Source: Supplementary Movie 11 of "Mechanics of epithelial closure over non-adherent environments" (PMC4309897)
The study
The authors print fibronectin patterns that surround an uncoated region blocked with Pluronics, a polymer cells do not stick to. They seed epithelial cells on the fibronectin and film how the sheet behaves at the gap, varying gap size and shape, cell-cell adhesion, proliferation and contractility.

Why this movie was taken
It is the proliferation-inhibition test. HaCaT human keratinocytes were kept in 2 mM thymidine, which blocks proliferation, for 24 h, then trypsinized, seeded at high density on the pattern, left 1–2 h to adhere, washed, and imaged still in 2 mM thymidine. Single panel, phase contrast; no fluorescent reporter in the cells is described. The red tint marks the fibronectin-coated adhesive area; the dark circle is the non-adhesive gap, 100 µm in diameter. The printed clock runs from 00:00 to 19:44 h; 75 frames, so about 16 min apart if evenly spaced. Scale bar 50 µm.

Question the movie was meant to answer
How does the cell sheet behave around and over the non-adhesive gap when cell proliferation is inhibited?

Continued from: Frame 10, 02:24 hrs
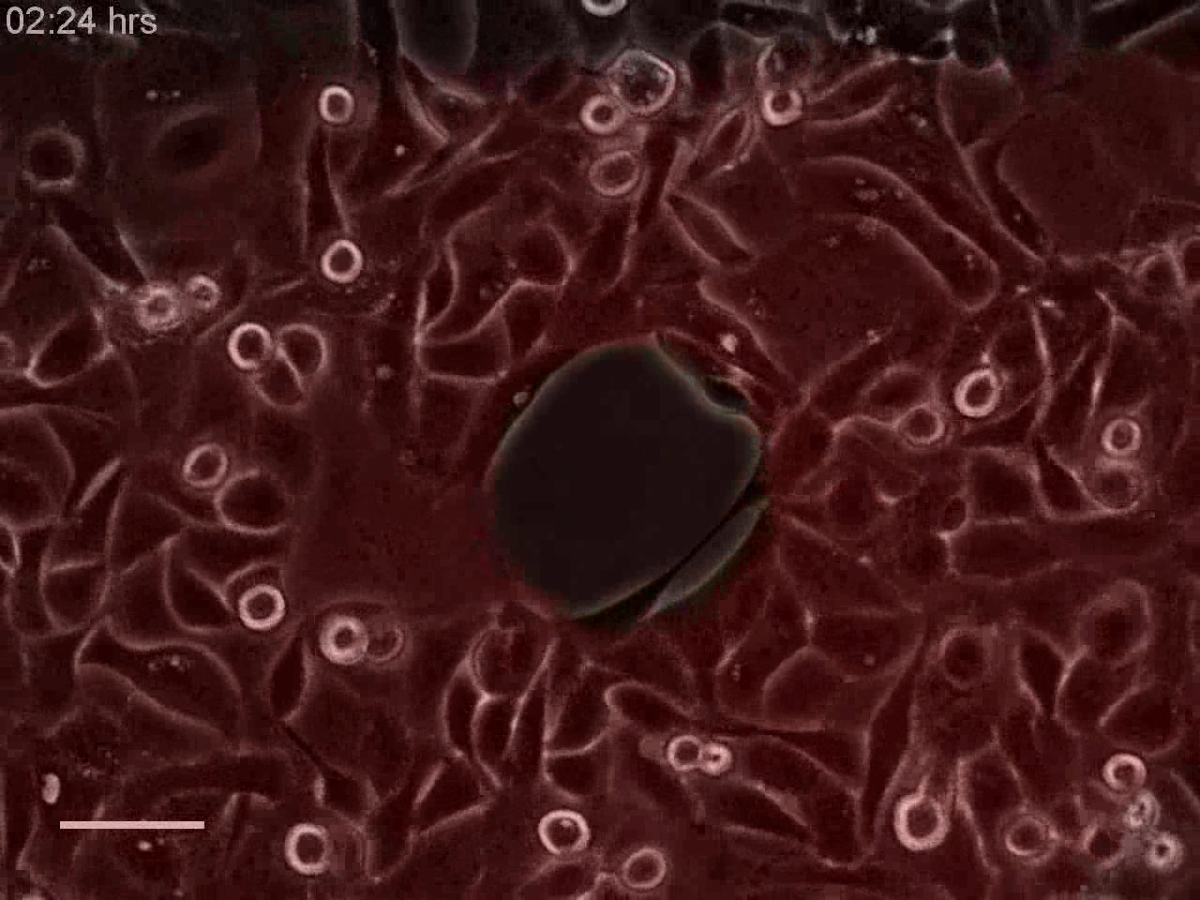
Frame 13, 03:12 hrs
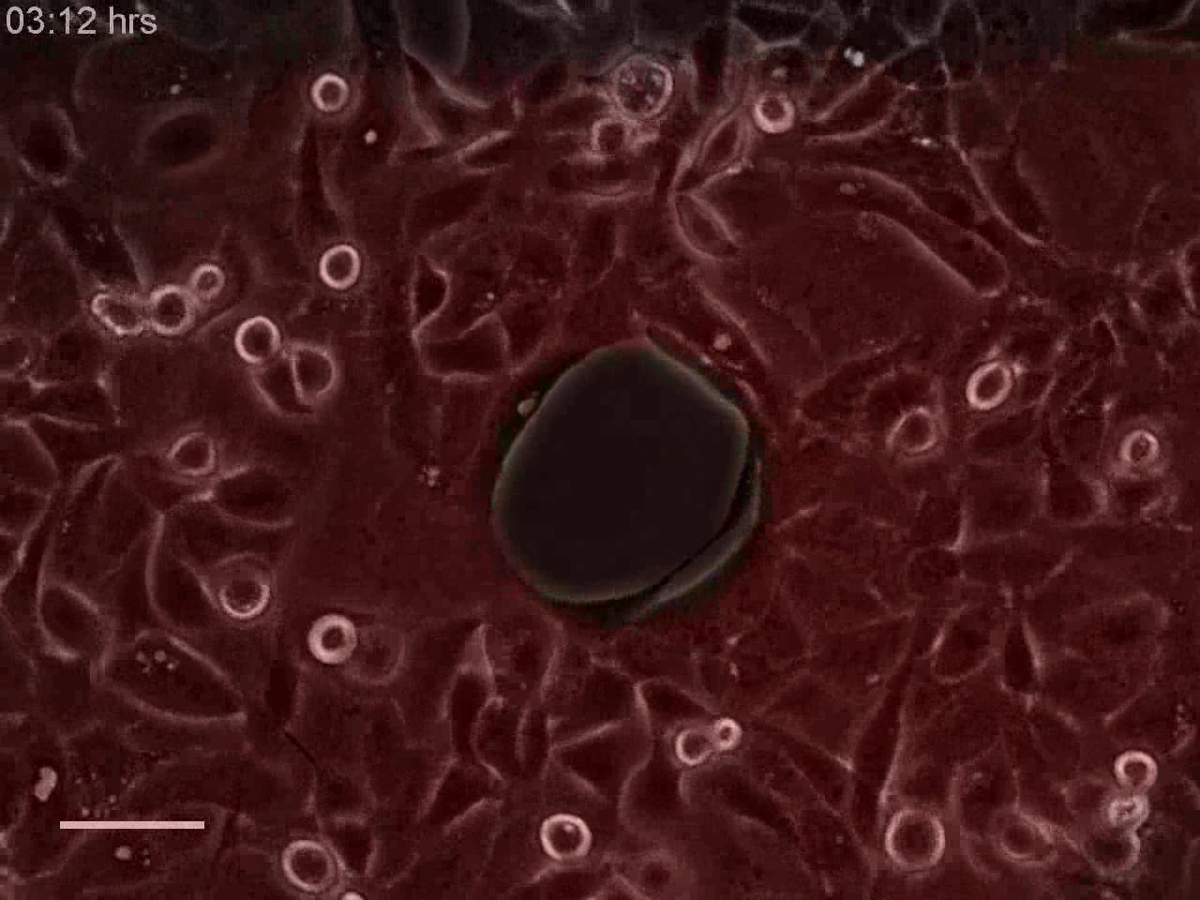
The keratinocytes around the right half of the gap are joining separate footholds into one smoother suspended margin. The upper-right bulge flattens, the indentation between it and the lower-right bridge fills, and by 03:12 a continuous rim follows the right side. The bridge gives a little ground as its straight edge bows outward and the opening behind it narrows, so overhang is being redistributed more than gained. Tension shared along a coupled edge would round it this way; whether an actin cable carries it is unseen. At the upper left, the straight margin is now clear, with a dark strip behind it, so my earlier report of a stationary left rim no longer holds there.

Right of the gap, bright borders fade progressively while several round cells stay sharp, arguing against focus loss alone. The cells are probably flattening to more even height as junctions mature. Above and well below the gap, round cells also lose their halos. Spreading continues without clear division.

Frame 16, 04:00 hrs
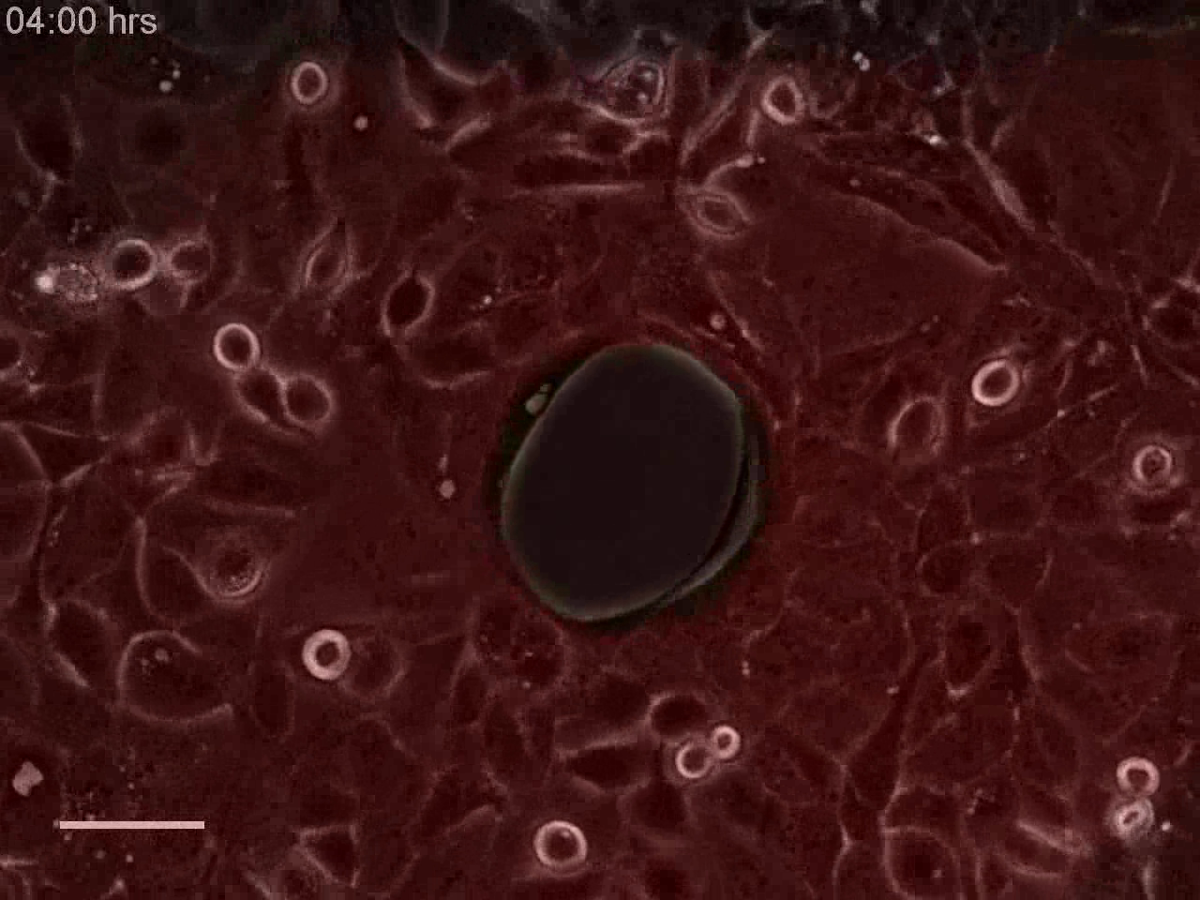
The keratinocytes around the gap are evening out the suspended margin, and the opening turns from an angular outline into a smoother oval. On the left, the edge draws slightly inward and a dark strip now follows more of that rim. At the bottom, the margin slips back toward the boundary, and the slit behind the lower-right bridge keeps narrowing. Coverage is therefore mostly redistributed, as expected if tension along a coupled edge pulls in its corners. An overhang on the left needs cells to support it, so the fibronectin I called largely bare is probably covered by very thin cells. The granules there compact into one drifting body, so they look more like debris than evidence for a cell.

To the left, anchorage has opposite outcomes: one round cell stays bright through 03:28, then lengthens into a leaf, and two others lose their halos as they flatten. The beaded outer member of the round chain breaks into granular remains, probably a dying cell.

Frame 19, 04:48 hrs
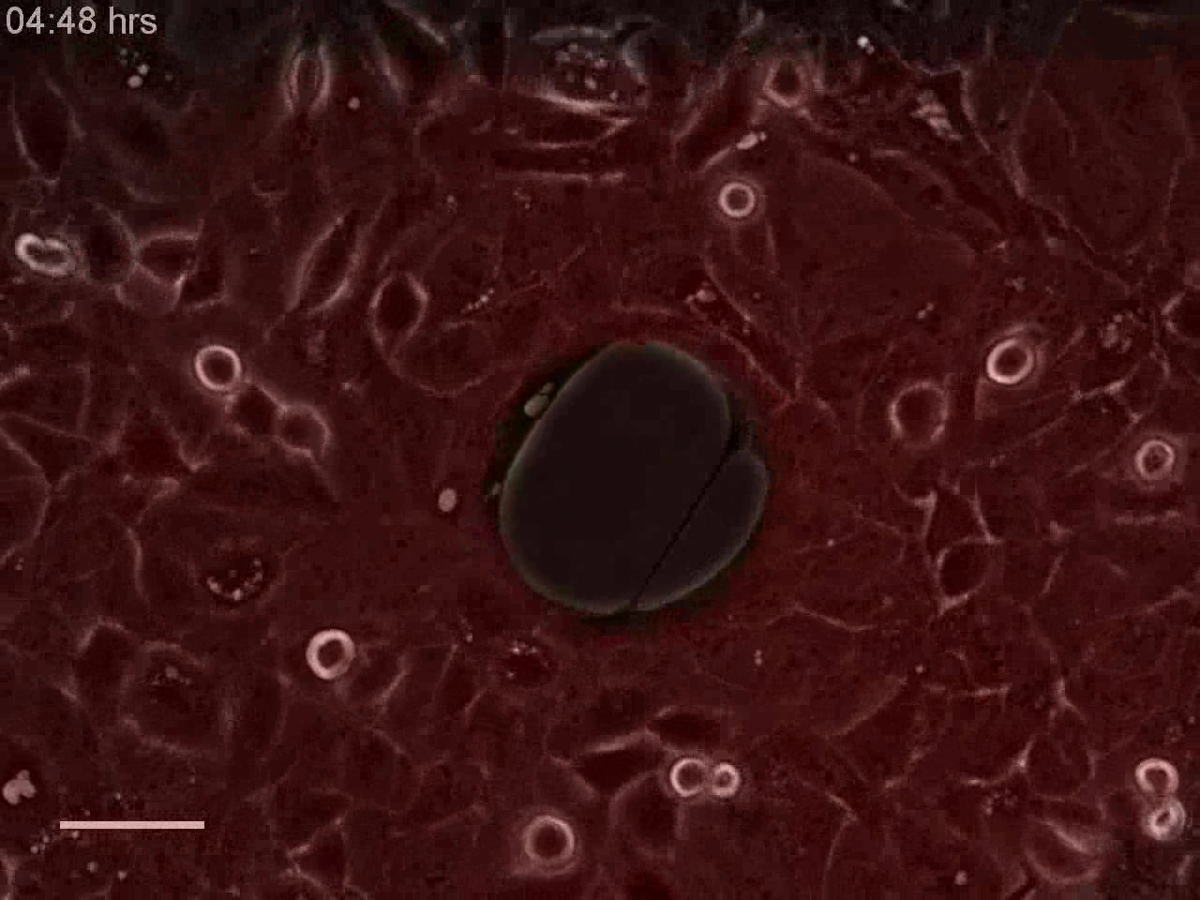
The keratinocytes at the lower right are losing their suspended bridge: what was a band draws out into a fine strand, and the opening behind it widens again. The bridge is still curved close to the rim at 04:16, but by 04:32 it lies as a nearly straight chord about 26 µm from the gap's centre, moving to about 23 µm and thinning further by 04:48. The space behind it now matches the open gap and has its own smooth margin along the boundary. With nothing to grip beneath it, the strand probably straightened under tension while its cytoplasm drained toward the ends. The left overhang holds.

Farther out, the chain's next member loses its halo, flattening, while its beaded neighbour becomes a smoother compact body, making disintegration less certain. Above the gap, a lens-shaped cell rounds up between 04:16 and 04:32, through weakened anchorage or perhaps mitotic entry; no division is visible.

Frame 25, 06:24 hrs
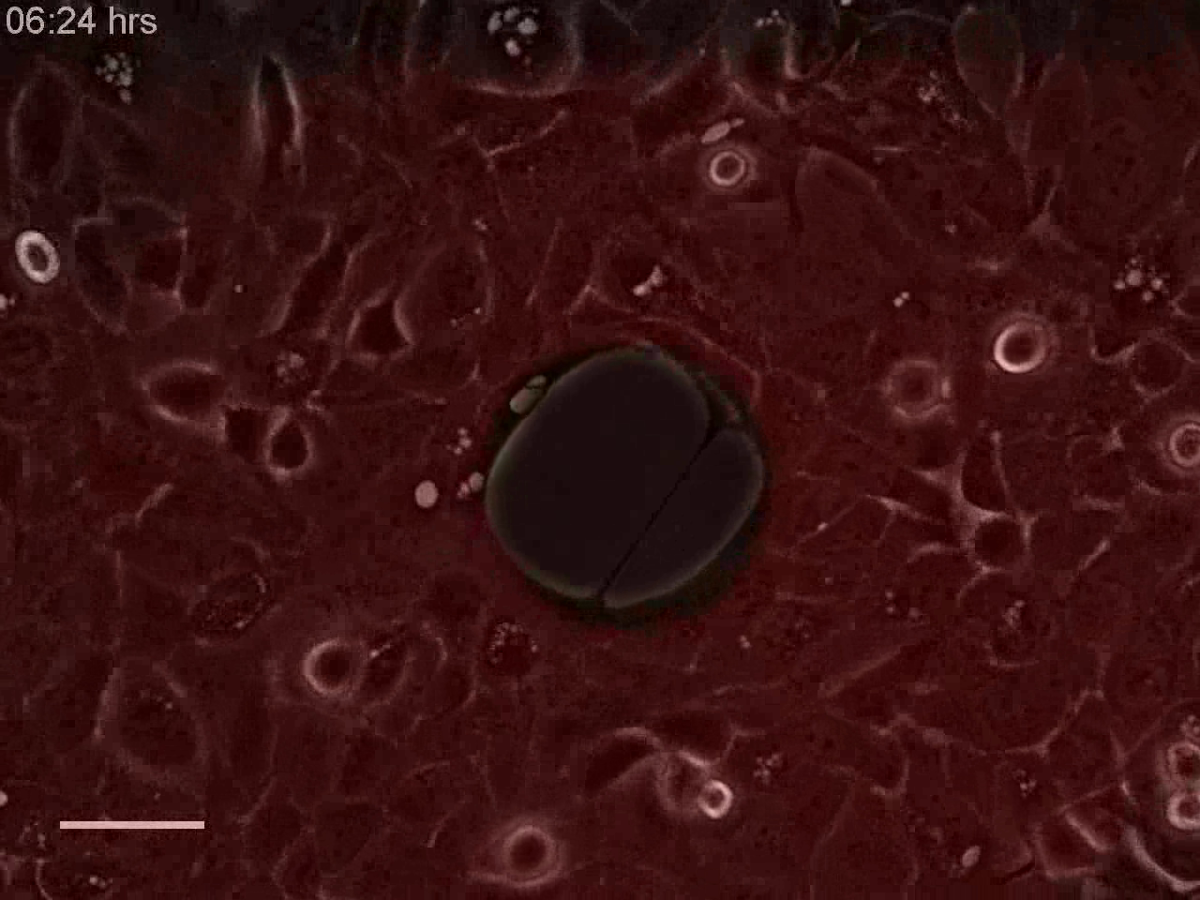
The keratinocytes keep a taut strand stretched across the gap for more than 90 minutes, but it brings little net closure; the two openings together still take up nearly 80% of the gap. The strand stays straight and its roots pull the margin into small points, as expected under tension. It moves about 10 µm toward the centre by 05:36, enlarging the smaller opening behind it at the larger one's expense, and then nearly stops. Shortening alone should slide it toward the nearer rim, so the margin cells holding its ends are probably carrying it. The suspended edge gains a little along the bottom, while the left overhang thins slightly, so support is still being redistributed.

Anchorage advances more clearly behind the margin. Left of the gap, a bright round cell loses its halo after 05:20 and flattens into an oval by 06:24; another below left dims late, and one member of the round pair below the gap flattens. The cell above the gap that had rounded stays single, which weakens the case for mitosis. With no clear division, spreading continues without yet driving closure.

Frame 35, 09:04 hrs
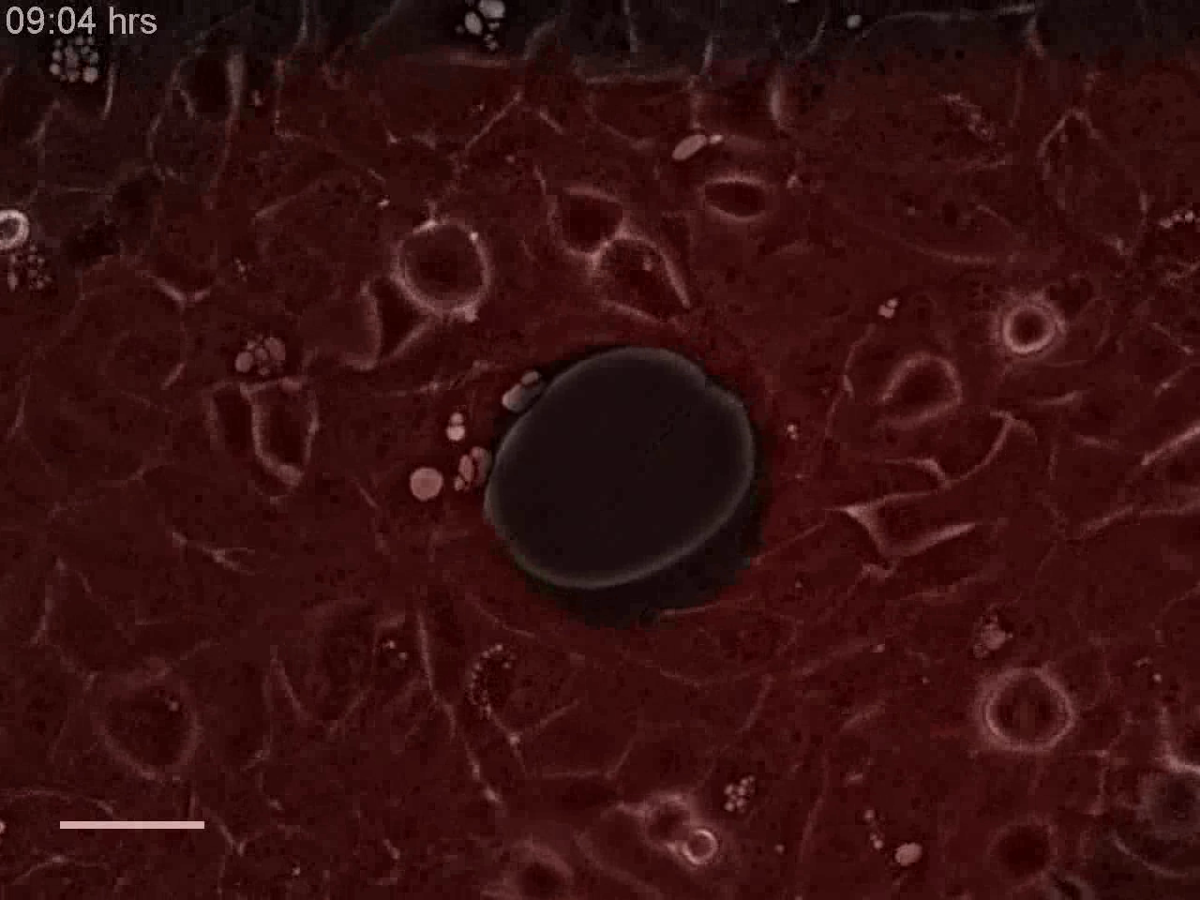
The keratinocytes lose the strand yet keep gaining ground over the gap, so their suspended margin does not depend on that tether. The strand is still taut at 07:12, faintly traceable across most of the gap at 08:00, and reduced to a stub at its upper-right root by 08:32, which then shrinks into the margin. It may have snapped or thinned beyond view. The two openings become one smooth oval, falling from about 77% to 70% of the gap, while the lower-right edge advances over the non-adhesive surface and leaves a widening dark crescent of overhang. Line tension along the curved edge, with cells supplied from behind, could produce this; an actin cable remains unseen.

Behind it, several round cells flatten, including the single one above the gap that had rounded, further weakening the case for mitosis there. Another cell above the gap probably does divide: it sharpens into a teardrop by 08:32, and at 08:48 a small round cell and a pointed one replace it, parted by a bright border at 09:04. By then two large cells, above left and well to the lower right, have also rounded up; a faint bar across the lower-right one would fit chromosomes lined up for division.

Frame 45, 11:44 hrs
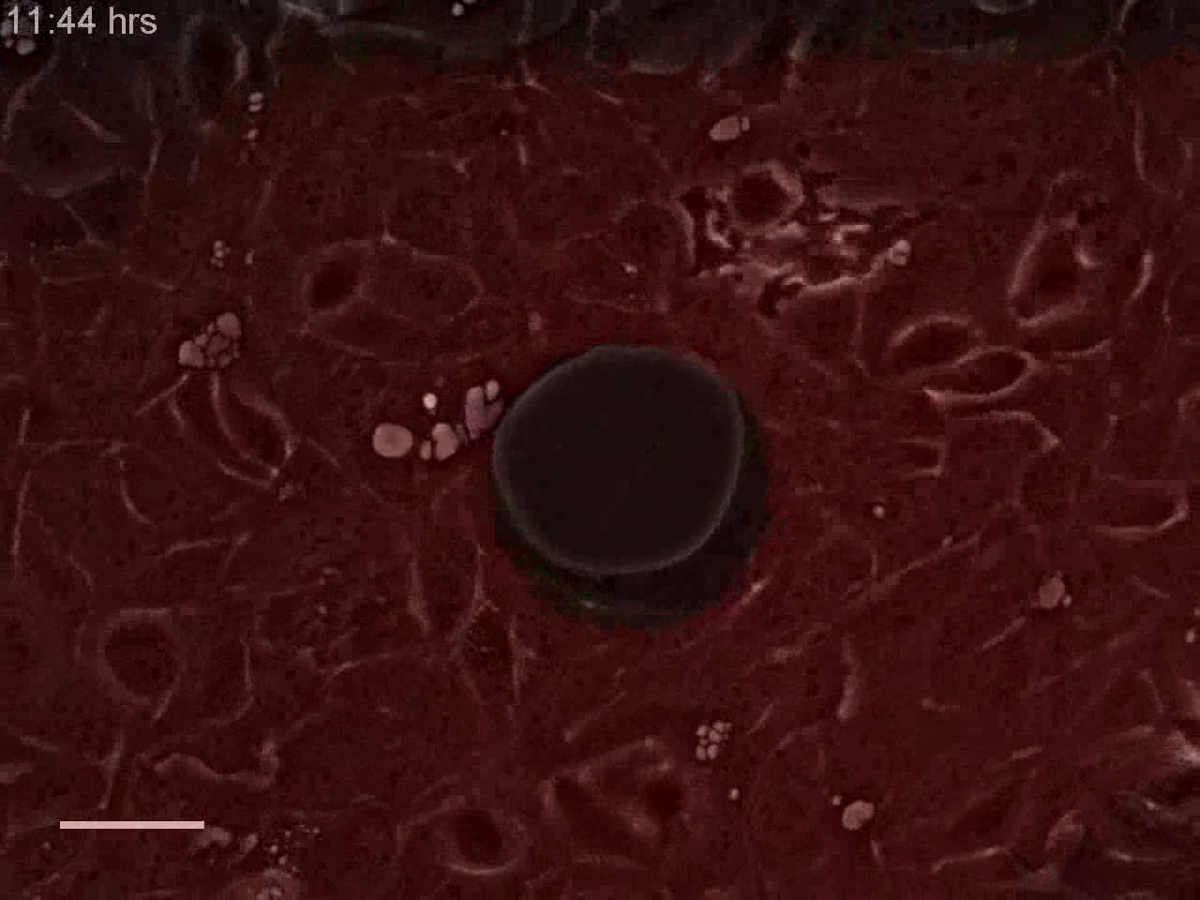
The keratinocytes lose and then regain their overhang, while two rounded cells prove to be mitotic: the one above left of the gap and the one well to the lower right are each two cells by 09:20, and both pairs then flatten. The thymidine block is therefore incomplete; perhaps these cells were already past S phase or slipped through slowly.

Advance is not steady. The opening grows from about 70% to 80% of the gap by 10:08 as the lower margin slides back toward the boundary. At the lower right rim a cell then draws into a bright-edged, rounded shape at 10:40, and a pale slit opens beside it between the suspended edge and the adhesive boundary. The slit probably marks a tear as the rim cell contracts. It seals by 11:28, and whether that cell divides cannot be resolved. The margin then moves inward, leaving an opening of about 67% by 11:44. Edge tension with cells yielding from behind would fit.

Above right of the gap, a broad, smooth area, probably one very thin cell, breaks by 11:28 into ragged bright folds around dark pockets. That cell may be retracting, tearing or dying.

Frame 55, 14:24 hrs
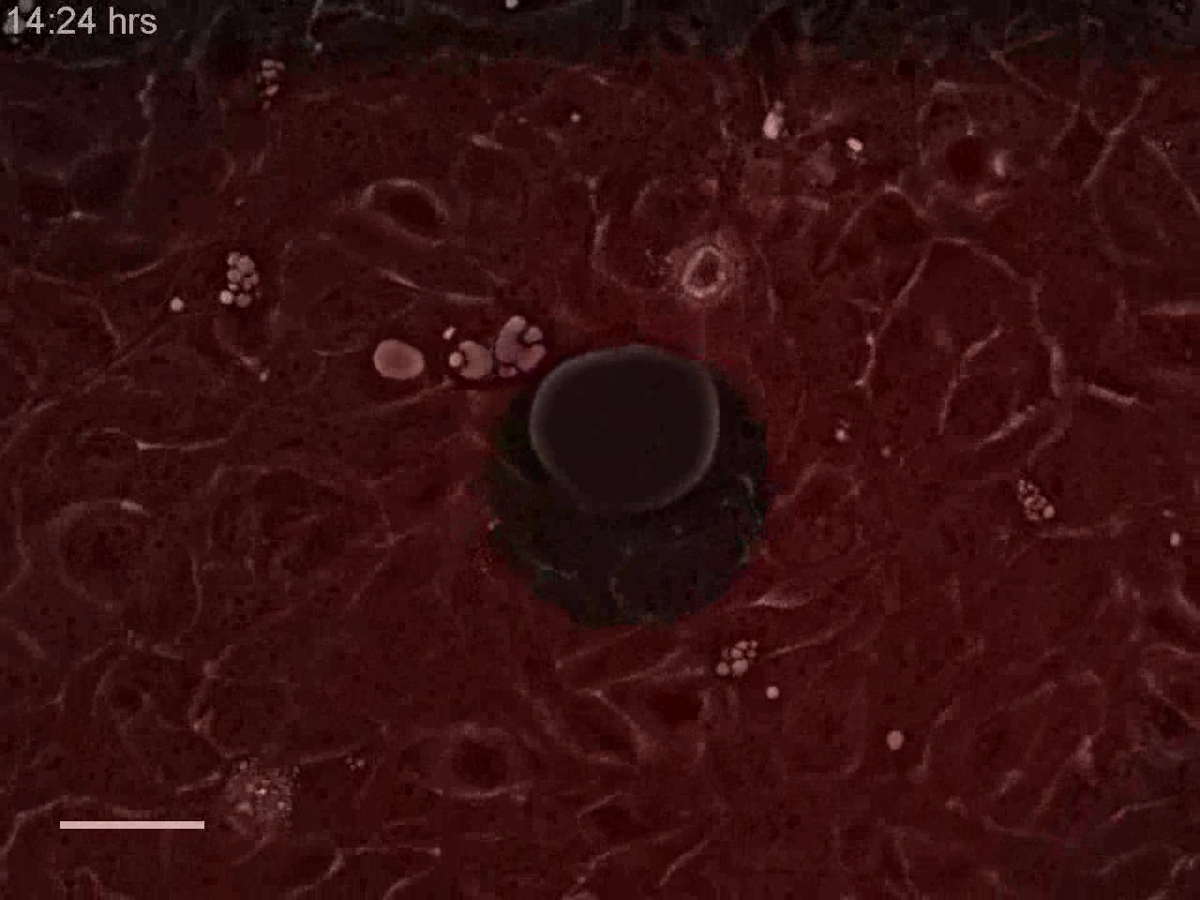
The keratinocytes are now moving as a coupled sheet, and suspended coverage accelerates: the opening shrinks from about 67% to under 40% of the gap's area, mostly after 12:32. The lower margin travels farthest and the sides draw in, while the upper margin stays at the adhesive boundary. Several compact bodies below and to either side of the gap shift steadily the same way, by roughly 18–30 µm, although the gap itself stays fixed, so the sheet is probably carrying them. That flow would feed the lower overhang, where faint internal outlines now suggest cell bodies or junctions. The smooth edge fits line tension.

At the left rim, a cell narrows from 12:48, rounds into a bright-edged ring at 13:20, and by 13:36 two dark bodies lie either side of a bright border before it flattens. This is probably a division right beside the gap, so new cells may now add a little to the supply.

The ragged area above right shrinks by 12:32 to a small granular patch that persists while its neighbours close around it, favouring one cell that retracted or died. Just above the gap, another ragged, dark-centred cell appears at 13:04 and compacts into a bright ring, probably a dying or detaching cell.

